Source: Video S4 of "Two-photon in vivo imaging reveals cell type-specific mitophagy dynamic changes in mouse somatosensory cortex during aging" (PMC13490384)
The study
The authors use two-photon imaging through a cranial window in awake, head-fixed male mice, free to run on a spinning disc, to measure mitophagy (removal of mitochondria via lysosomes) in neurons and astrocytes of layer 2/3 somatosensory cortex at two ages, 2-3 and 18-20 months.

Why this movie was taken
It is the old-aged astrocyte example (label: rAAV-GFAP-mt-Keima, Old-aged) in a set of four covering two cell types and two ages. A virus with the GFAP promoter drives mt-Keima, a pH-sensitive protein targeted to mitochondria, in astrocytes of wild-type mice. Excitation is at 800 nm, chosen to favour mt-Keima in acidic surroundings, so red signal is taken to mark mitochondria delivered to acidic lysosomes. Individual mitochondria are not resolved. Single panel, red channel. Recordings were made at about 1 image per second for 5 min; the label says playback is at 10x speed. No clock is printed. A white scale bar is shown, its length not stated for the movie.

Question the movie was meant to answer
How does the mt-Keima signal in astrocytes of an old mouse look, and how does it behave over minutes?

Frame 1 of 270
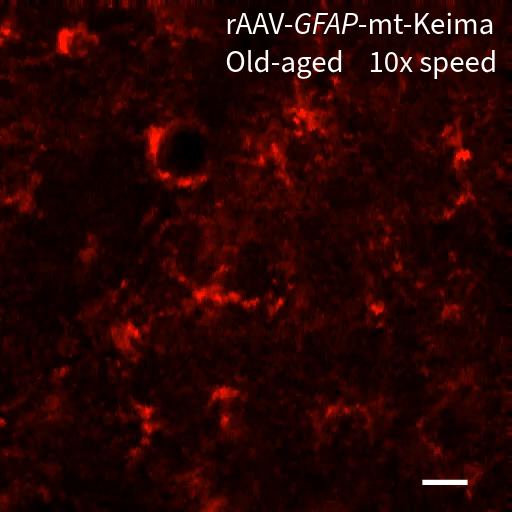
Astrocytes in layer 2/3 of an old mouse's cortex are being watched as they handle worn mitochondria. Each astrocyte spreads branches and very fine leaflets among neurons and synapses, and sends endfeet onto blood vessels, with mitochondria along much of this arbor. In mitophagy, a damaged mitochondrion is typically enclosed in an autophagosome that fuses with a lysosome. Keima resists lysosomal proteases, so it keeps reporting from that acidic interior, and its signal reflects accumulated delivery and clearance rather than the instantaneous rate.

At the start, the acid-weighted mt-Keima signal is uneven: bright clusters, probably astrocyte somata and thick branches, stand out from a dim mesh that probably comes from fine processes. A strong crescent hugs a round, black profile, most likely a vessel in cross-section wrapped by astrocyte endfeet or an adjacent soma. Fainter dark ovals bordered by signal are probably unlabelled neuronal cell bodies.

Acidified mitochondrial material therefore seems to be present in several astrocyte compartments. Some signal could still come from neutral mitochondria or from age-related lipofuscin, which in other mice also sits in astrocyte lysosomes (PMC10067636) and which one channel cannot exclude. The recording now tests whether these pools shift, grow or fade in the awake animal over the roughly 90 successive images shown; a single frame cannot show turnover or an effect of age.

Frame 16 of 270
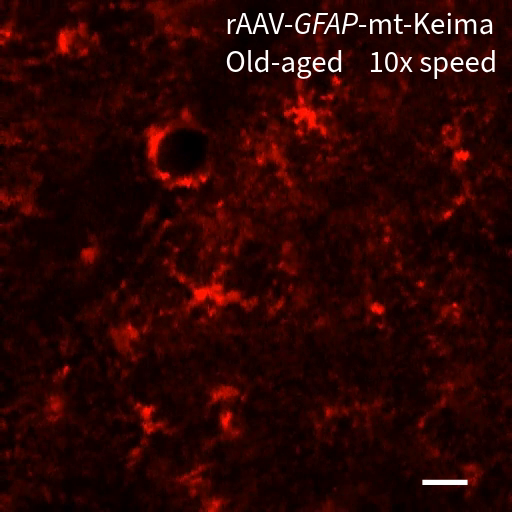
The old astrocytes keep their acid-weighted mt-Keima in the same places over about five seconds (five successive images), with no cluster clearly travelling, splitting or vanishing. The perivascular crescent and main soma-sized clusters persist, as expected if most of this signal sits in lysosomes that have accumulated mitochondrial material. In other cells, enclosing a mitochondrion and acidifying it generally takes minutes or longer.

What changes is how much of each arbor is seen. One star-shaped astrocyte gains crisper, brighter branches, while its neighbour nearer the vessel and the beaded process beside a dark oval soften; signal also appears along the vessel's upper rim. These gains and losses come in two steps, one just after the first image and one at the end, and are shared by separate cells. They are best explained by the awake brain shifting slightly in depth, bringing different branches and endfeet into the thin optical section. Small lysosome movements within branches could contribute but cannot be separated here, so the brightening is not evidence of new mitophagy.

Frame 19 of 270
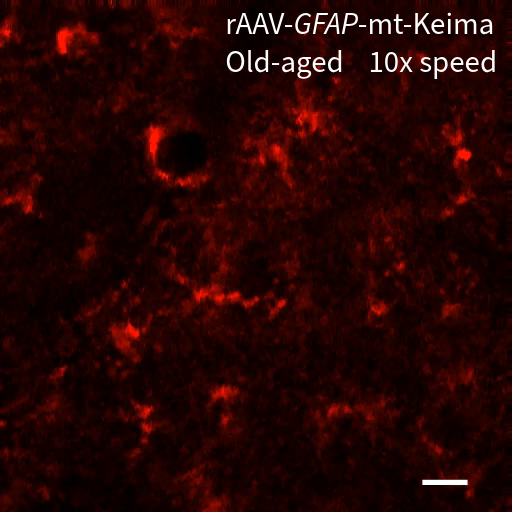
The astrocytes have returned to much the view they gave at the start, within a single image step of about one second, which strengthens the case that the tissue moved rather than that mitophagy changed. The star-shaped astrocyte loses its crisp branches, its neighbour nearer the vessel regains a bright body and a tapering process, and the thick branched cluster below thins back to a beaded process beside the dark oval. The signal along the vessel's upper rim also fades, while the endfoot-like crescent on its other side stays.

Lysosomes would be unlikely to empty in one cell and fill in its neighbour this fast, then restore the earlier pattern. A brief depth shift, perhaps from running or a posture change, would do so by swapping which parts of each arbor lie in focus; axial shifts of several microns are known in head-fixed mice (PMC7318612). The vessel's dark profile keeps about the same width or is very slightly smaller, so there is no dilation. The underlying acidified pool is probably unchanged.

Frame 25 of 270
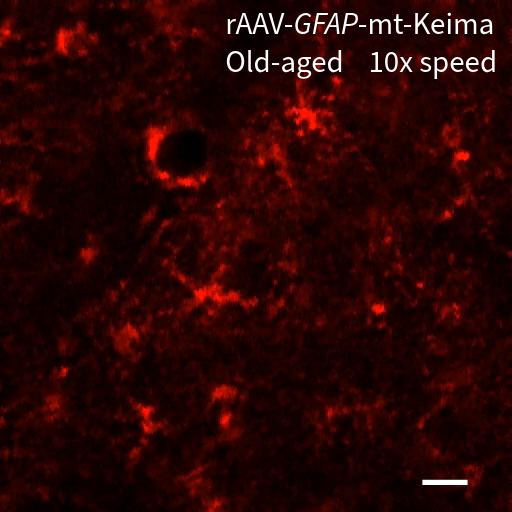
The old astrocytes are again seen at a slightly different depth, and their acidified mitochondrial pool probably has not changed. Over two images, about two seconds, the star-shaped astrocyte regains its crisp, radiating branches while its neighbour nearer the vessel dims slightly. The beaded process lower down thickens into a forked cluster, much as it looked just before the last reversal. The change builds over both steps, and a soma-sized cluster farther from the vessel fades as smaller spots elsewhere sharpen. Real lysosomal filling or a pH change would not be expected to restore the same pattern in separate cells; brain movement between nearby depths explains it better.

The shift also shows how this material is arranged. Signal extends from the star-shaped cell's centre into its main branches, so acidified mitochondria are probably not confined to the soma. The forked cluster's arms border dark ovals, consistent with astrocyte processes passing around neuronal bodies. The perivascular crescent persists, and the vessel shows no clear dilation.

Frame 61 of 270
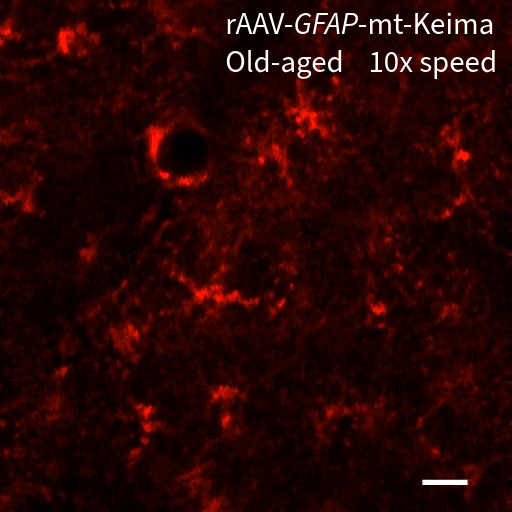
The old astrocytes hold their acid-weighted mt-Keima pool nearly unchanged for about a dozen seconds, while the tissue moves less than in the earlier swings. The star-shaped cell, its dimmer neighbour, the forked cluster and the perivascular crescent all keep their positions, and no cluster clearly travels, divides or disappears. This steadier stretch fits acidified mitochondrial material being held in lysosomes, with any delivery and clearance too slow or too balanced to show here. Lysosomes could still move within a cluster unseen.

The section is not fixed, however. About four seconds in, the star-shaped cell and the forked cluster's centre brighten together for some two seconds and the lower perivascular band fills out. They then settle, and by the end the pattern leans back toward the opening view, with a softer star-shaped cell and a thinner forked cluster. These changes are shared by separate cells and reverse, so a small depth drift probably accounts for them. The vessel shows no clear lasting change in calibre.

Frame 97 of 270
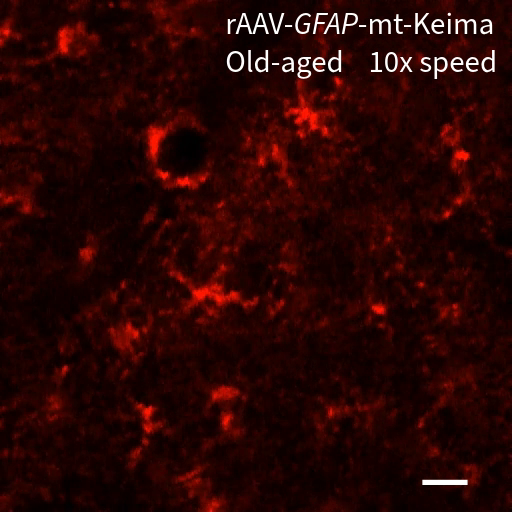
The old astrocytes keep their acid-weighted mt-Keima in the same compartments for roughly another dozen seconds, extending the steadier stretch to about 24 seconds. The star-shaped cell, its dimmer neighbour, the forked cluster and the perivascular crescent all stay in place, with no cluster clearly travelling, dividing or disappearing. This fits a standing lysosomal pool of mitochondrial material better than rapid turnover, although balanced delivery and clearance, or lysosomes shuffling inside a cluster, would look the same.

The slight changes are spread across separate cells. The section first stays near the opening view for about three seconds, then moves a little away from it. The star-shaped astrocyte's short branches separate more clearly, the forked cluster's centre fills out, and the strands just beside the vessel are slightly stronger. A small depth drift probably explains these better than new mitophagy. The vessel's dark profile keeps about the same width, so its endfoot-like covering is not visibly being stretched by dilation.

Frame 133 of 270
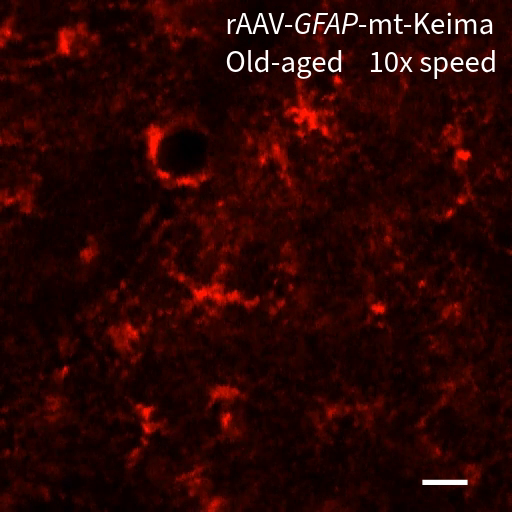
The old astrocytes show no visible net gain or loss of acid-weighted mt-Keima over roughly another dozen seconds, so the steadier stretch now reaches about 36 seconds. The star-shaped cell, its dimmer neighbour, the forked cluster and the perivascular crescent keep their places and nearly their brightness. The lack of a shared decline also argues against marked bleaching hiding a slow gain. A long-lived lysosomal store still fits best, but a mitophagy event too small to resolve, or one balanced by degradation, would be missed, and so would any change slower than this short window.

The forked cluster's fine arms and the dim mesh around it soften slightly, but they also vary between neighbouring moments, so small tissue movements and noise probably account for this. The crescent stays strongest along the same parts of the vessel wall, suggesting that acidified material is unevenly held around it, though the section may miss other endfeet. The vessel shows no lasting change in calibre.

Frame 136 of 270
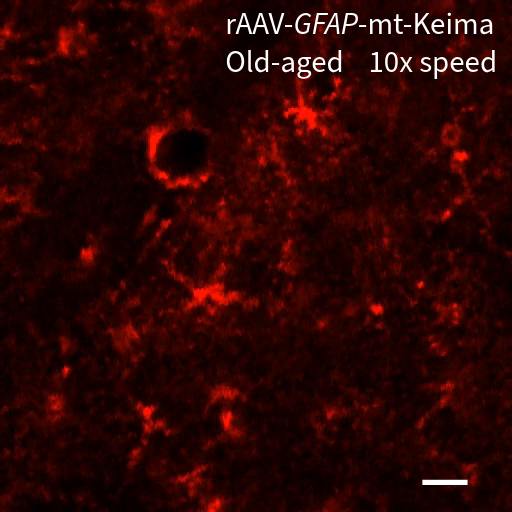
The steadier stretch ends as the old astrocytes probably shift again in depth, with no sign that their acidified mitochondrial pool has suddenly changed. Within one image step, about a second, the star-shaped cell regains crisp branches while its neighbour nearer the vessel fades. The forked cluster thickens at its centre even as its far arm weakens. The swings in the first seconds paired the star-shaped cell's sharpening with its neighbour's dimming in the same way, so a move along the same depth range, now somewhat farther, explains this better than coordinated lysosomal filling and emptying.

The new section shows more of the perivascular covering: the endfoot-like crescent becomes more continuous, and strands running away from the vessel sharpen, so its earlier patchiness was partly due to sectioning. A small ring also becomes clear beside a bright spot far from the vessel, probably signal around an astrocyte nucleus or a capillary. The vessel's width is little changed, giving no clear evidence of dilation.

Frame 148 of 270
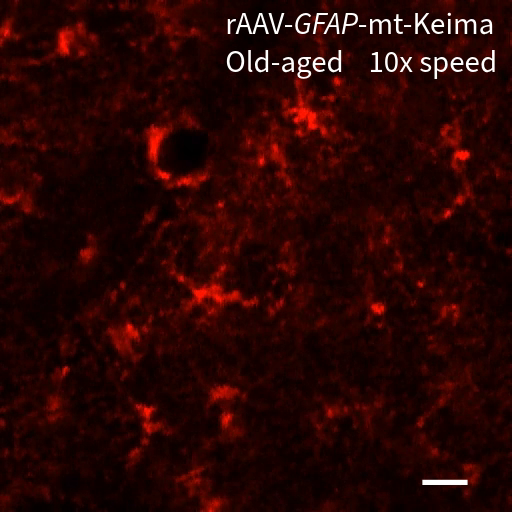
The old astrocytes drift back toward the depth seen in the steadier stretch over about four seconds, and their acidified mitochondrial pool probably stays the same. About half of the change reverses in the first second: the forked cluster's centre thins, the soma-sized cluster below it brightens, and the strands running away from the vessel weaken. The section then hovers for about two seconds, with the star-shaped cell still crisp, and in the last step that cell softens as its neighbour nearer the vessel shows bright spots and the forked cluster's far arm becomes clearer. Gains and losses again occur together in separate cells, which fits a moving section better than lysosomes filling and emptying.

This uneven return might reflect the brain settling after a movement, though the mouse's behaviour is not shown. The endfoot-like crescent thins along its lower part but stays in place, and the vessel keeps about the same width, giving no clear sign of dilation.

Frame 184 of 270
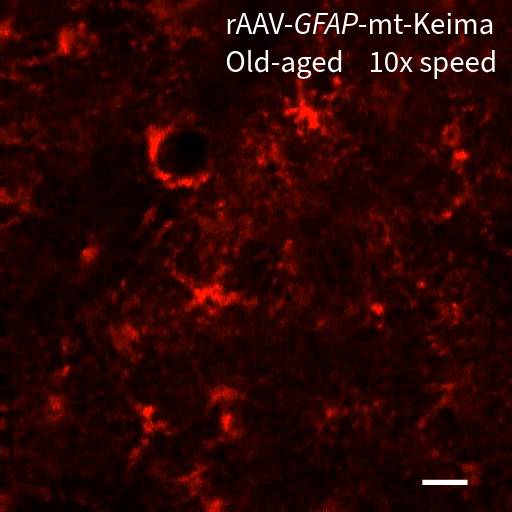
The old astrocytes keep their acid-weighted mt-Keima in the same somata, branches and perivascular covering for roughly another dozen seconds, so about one minute now passes without visible net gain or loss. The star-shaped cell, the forked cluster and the crescent stay in place, and no cluster travels, divides or disappears for good. A slowly turning-over lysosomal store still fits best, though balanced delivery and clearance remains possible.

The section does move, however. After the first few seconds it fluctuates around a depth slightly toward that of the last brief shift and does not settle back to the steadier stretch. The star-shaped cell looks more compact and sharp while its neighbour dims, the forked cluster's centre fills as its far arm weakens, and the soma-sized cluster below it fades. The small ring far from the vessel is again clear. Its closing alongside these changes suggests a fixed structure cut by the section, rather than a newly formed mitophagy compartment. The vessel shows no clear change in calibre.

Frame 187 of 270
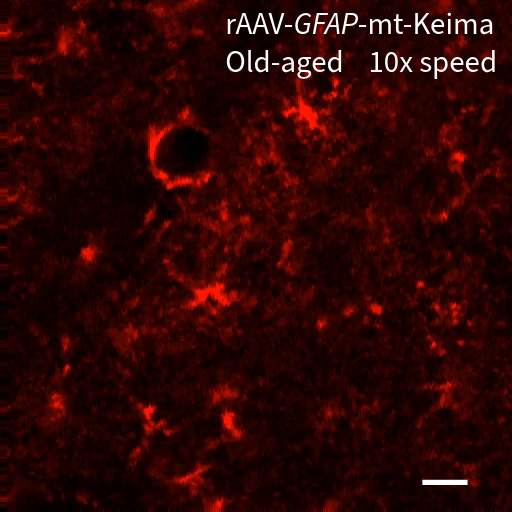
The old astrocytes are probably displaced again within about one second, and their stored acidified mitochondrial material need not have changed. Rows at the field's edge become jagged, direct evidence of movement during the scan. The forked cluster becomes more compact as its far arm fades, the small ring far from the vessel weakens, and two spots appear beside an existing bright one. New lysosomal deliveries would not be expected to coincide with losses in separate cells. The star-shaped cell stays crisp while the ring fades, and most of the other changes continue those of the last brief shift, so this is probably a larger move in the same direction.

The perivascular covering thins along its thickest part but extends around the vessel's upper rim, with a spot just outside it. The dark profile looks about 4% wider. In other awake mice, running dilates cortical arterioles (PMC7556878), but a different cut through the vessel and its endfeet could look the same, and widening in step with the displacement favours the cut; dilation remains possible but unproven.

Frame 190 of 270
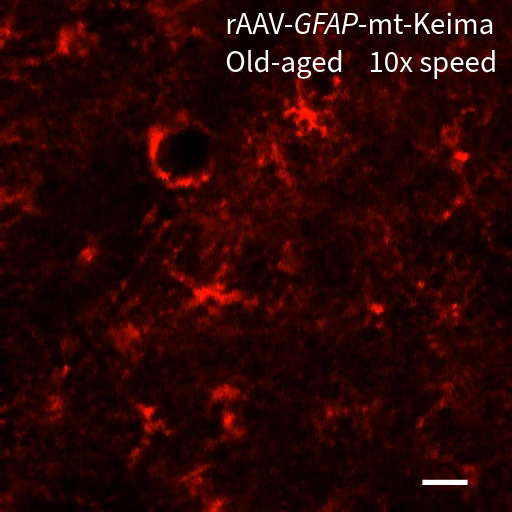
The old astrocytes come back to their earlier section within about one second, so the last change was probably a brief displacement of the tissue and not a burst of mitophagy. The jagged rows at the field's edge are gone. The small ring far from the vessel is clear again, and the forked cluster regains arms that border the dark oval, probably processes passing around a neuronal body. The two spots beside the persistent bright one have almost vanished. Lysosomes would not be expected to acidify and clear material this fast, so these spots were more likely branches or lysosome clusters lying just outside the usual plane.

The perivascular covering thins along its lower part and the spot outside the upper rim dims, while a fine arc along that rim remains. The vessel's dark profile changes too little to say whether its slight apparent widening has reversed. A short dilation cannot be excluded, but the matching changes in distant cells favour a shifted cut through vessel and endfeet.

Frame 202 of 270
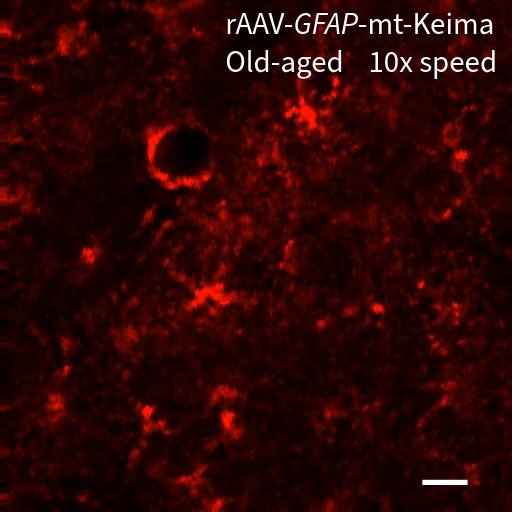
The old astrocytes hold their acidified mitochondrial pool steady for about two seconds. Over the next two images the tissue is then probably displaced again, toward the section seen in the brief shift two notes ago. Two spots beside the persistent bright one return in nearly the same places, faintly at first and then clearly. Their repeated appearance supports the view that they are stable branches or lysosome clusters just outside the usual plane, because newly formed mitophagy compartments would be unlikely to vanish and re-form at the same sites within seconds.

The forked cluster again loses its far arm and becomes compact, and the soma-sized cluster below it fades while another farther away sharpens. Jagged rows at the field's edge again point to movement during the scan. The small ring far from the vessel remains visible, so this shift is probably somewhat smaller.

The perivascular covering again reaches farther along the vessel's upper rim. The dark profile widens at most slightly, so dilation remains unproven.

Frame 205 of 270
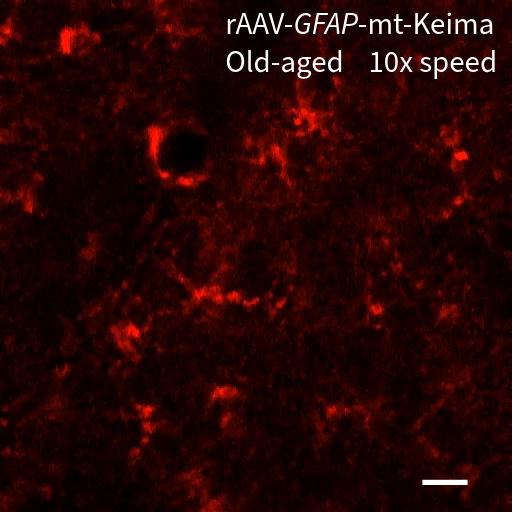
The old astrocytes swing within one image step, about a second, to the opposite side of their recent range, close to the section seen in the opening frame and the opening-like moments of the steadier stretch, while their acidified mitochondrial pool probably stays the same. The star-shaped cell loses its crisp branches as its neighbour nearer the vessel regains a body and a tapering process. The forked cluster thins and recovers its beaded far arm beside the dark oval, and the soma-sized cluster below it brightens. The two recurring spots nearly vanish, the small ring far from the vessel blurs, and the jagged rows are gone. So many separate cells recovering a familiar pattern together fits tissue moving in depth; lysosomes would not be expected to refill and empty in such concert.

The perivascular covering thins along its lower part, and the vessel's dark profile is about 7% narrower. A small dilation that has now relaxed remains possible, but such a fast change in step with the tissue is explained more simply by a changed cut through the vessel and its endfeet.

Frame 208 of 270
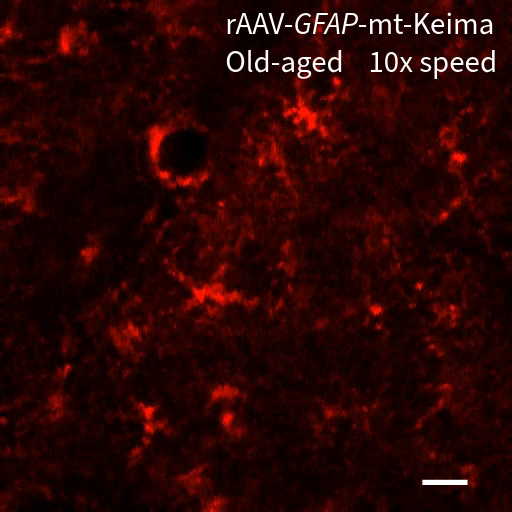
The old astrocytes return within about one second to roughly the depth where the tissue has been resting in the last quarter minute, while their stock of acidified mitochondrial material has probably not changed. The star-shaped cell regains crisp branches as its neighbour nearer the vessel loses its compact body. The forked cluster thickens at its centre while its beaded far arm weakens, the soma-sized cluster below it fades, and the small ring far from the vessel sharpens; the two recurring spots are only faint. The opening-like view therefore lasted a single image. These astrocytes probably hold stable lysosomal stores at slightly different depths; independent mitophagy events would be unlikely to recur in the same combination.

The perivascular covering becomes more continuous along its lower part while the dark profile keeps about the same width, so more endfoot material enters the section without clear dilation. The recent run of shifts might reflect a more active mouse, but its behaviour is not shown.

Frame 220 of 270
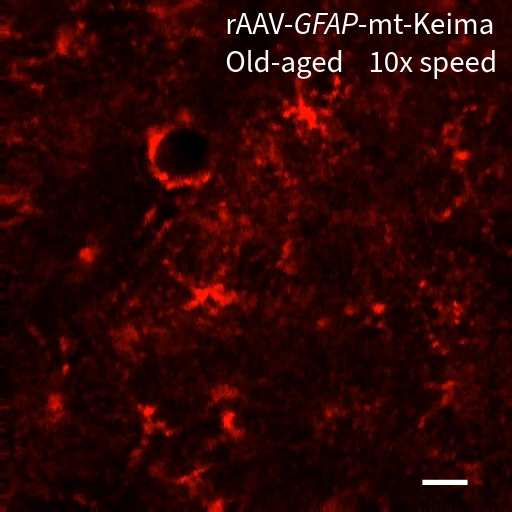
The old astrocytes probably swing twice, over about four seconds, toward the displaced section seen earlier, while their acidified mitochondrial store shows no net change. The two spots beside the persistent bright one appear in the first new image, nearly vanish in the next, then return over two more. The forked cluster shortens, lengthens and shortens again on the same schedule, and the soma-sized cluster below it fades, partly recovers and fades. That shared timing across separate cells ties the spots to tissue position; lysosomes acidifying and clearing cargo independently would not be expected to keep step.

The star-shaped cell stays crisp and the small ring remains visible, so this shift is probably a little smaller than the one that breaks up the ring. By the end, the perivascular covering forms a smoother band along its lower part, and a spot reappears just outside the upper rim. The vessel's dark profile is slightly wider, which could be mild dilation or a different cut through the vessel and its endfeet.

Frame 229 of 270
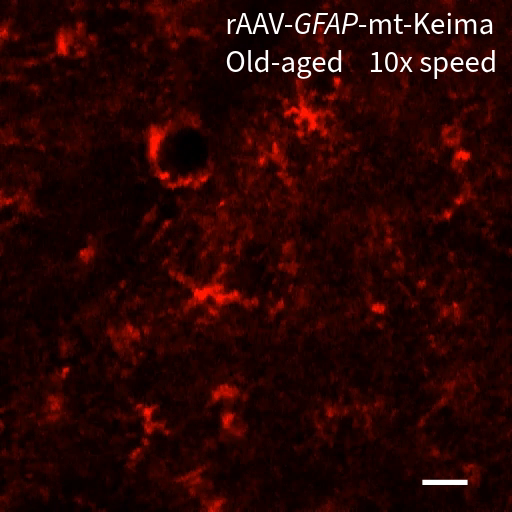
The old astrocytes settle back from the displaced section over about three seconds, and their acidified mitochondrial store probably stays unchanged. The return is uneven. In the first two images the nearer of the two recurring spots dims while the farther one stays bright, and most of the recovery comes in the last step. By then both spots have nearly gone, the forked cluster has regained arms bordering the dark oval, the star-shaped cell's neighbour shows bright spots again, and the soma-sized cluster below is stronger. Because the persistent spot does not fade as the flanking spots disappear, a general loss of acidity is an unlikely explanation; tissue settling in depth fits better.

The star-shaped cell softens but keeps its short branches, and the small ring stays visible, so the section probably lies between the two familiar views. The perivascular covering becomes thinner and more beaded along its lower part. The vessel narrows only slightly, so relaxation from a mild dilation remains unproven.

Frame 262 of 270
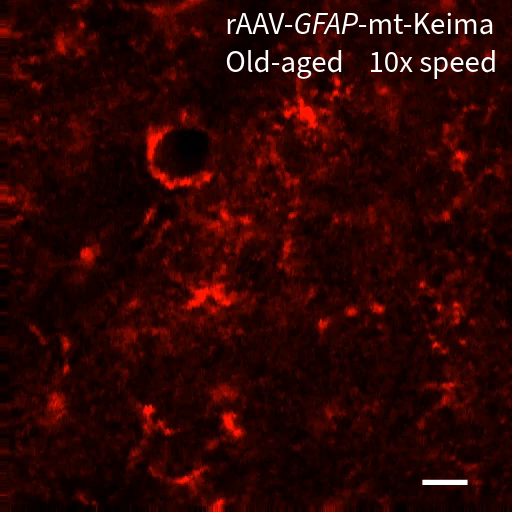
The old astrocytes hold their acidified mitochondrial store steady for about ten seconds, then are sharply displaced within one image step, probably by brain movement. The section does shift once in between: about two seconds in, the star-shaped cell's neighbour dims and the forked cluster's far arm weakens, and that intermediate view then lasts about eight seconds, with one flanking spot flickering. Then both spots beside the persistent bright one return, the forked cluster becomes compact, the soma-sized cluster below it fades and the small ring dims and breaks up, with jagged rows at the field's edge. Loss of the full ring makes this most like the larger shift seen around one minute.

The new section also catches more of the fine arbor: a mesh sharpens between vessel and forked cluster, and a curved process appears among the lowest cells, so acidified material probably extends into branches usually out of plane. The perivascular band smooths, and the vessel's dark profile widens slightly. Its repeated widening with movement could mean running-linked dilation, but because it keeps step with the displacement, a different cut is the simpler explanation.

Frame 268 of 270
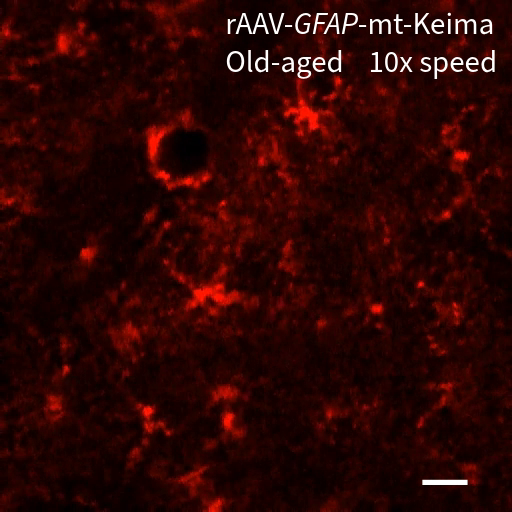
The old astrocytes settle part of the way back from the displaced section over about two seconds, and their acidified mitochondrial store probably ends the recording much as before. The two flanking spots dim and the small ring becomes whole again within the first second. The forked cluster's arms then sharpen around the dark oval, the soma-sized cluster below brightens, and the mesh and curved process recede. The view matches the intermediate one held before this displacement, not the opening one, so the section has drifted in depth since the start. Loss and recovery in separate cells again fit returning tissue better than lysosomes emptying and filling.

The vessel's dark profile narrows slightly as its covering becomes more beaded, in step with the tissue's return, so nothing here points to a separate dilation relaxing.

Across the movie, about a minute and a half of tissue time, familiar patterns keep returning without visible net gain or loss. This fits a slowly turning-over lysosomal store, but cannot give a mitophagy rate, exclude lipofuscin, or show an effect of age without the young-mouse comparison.

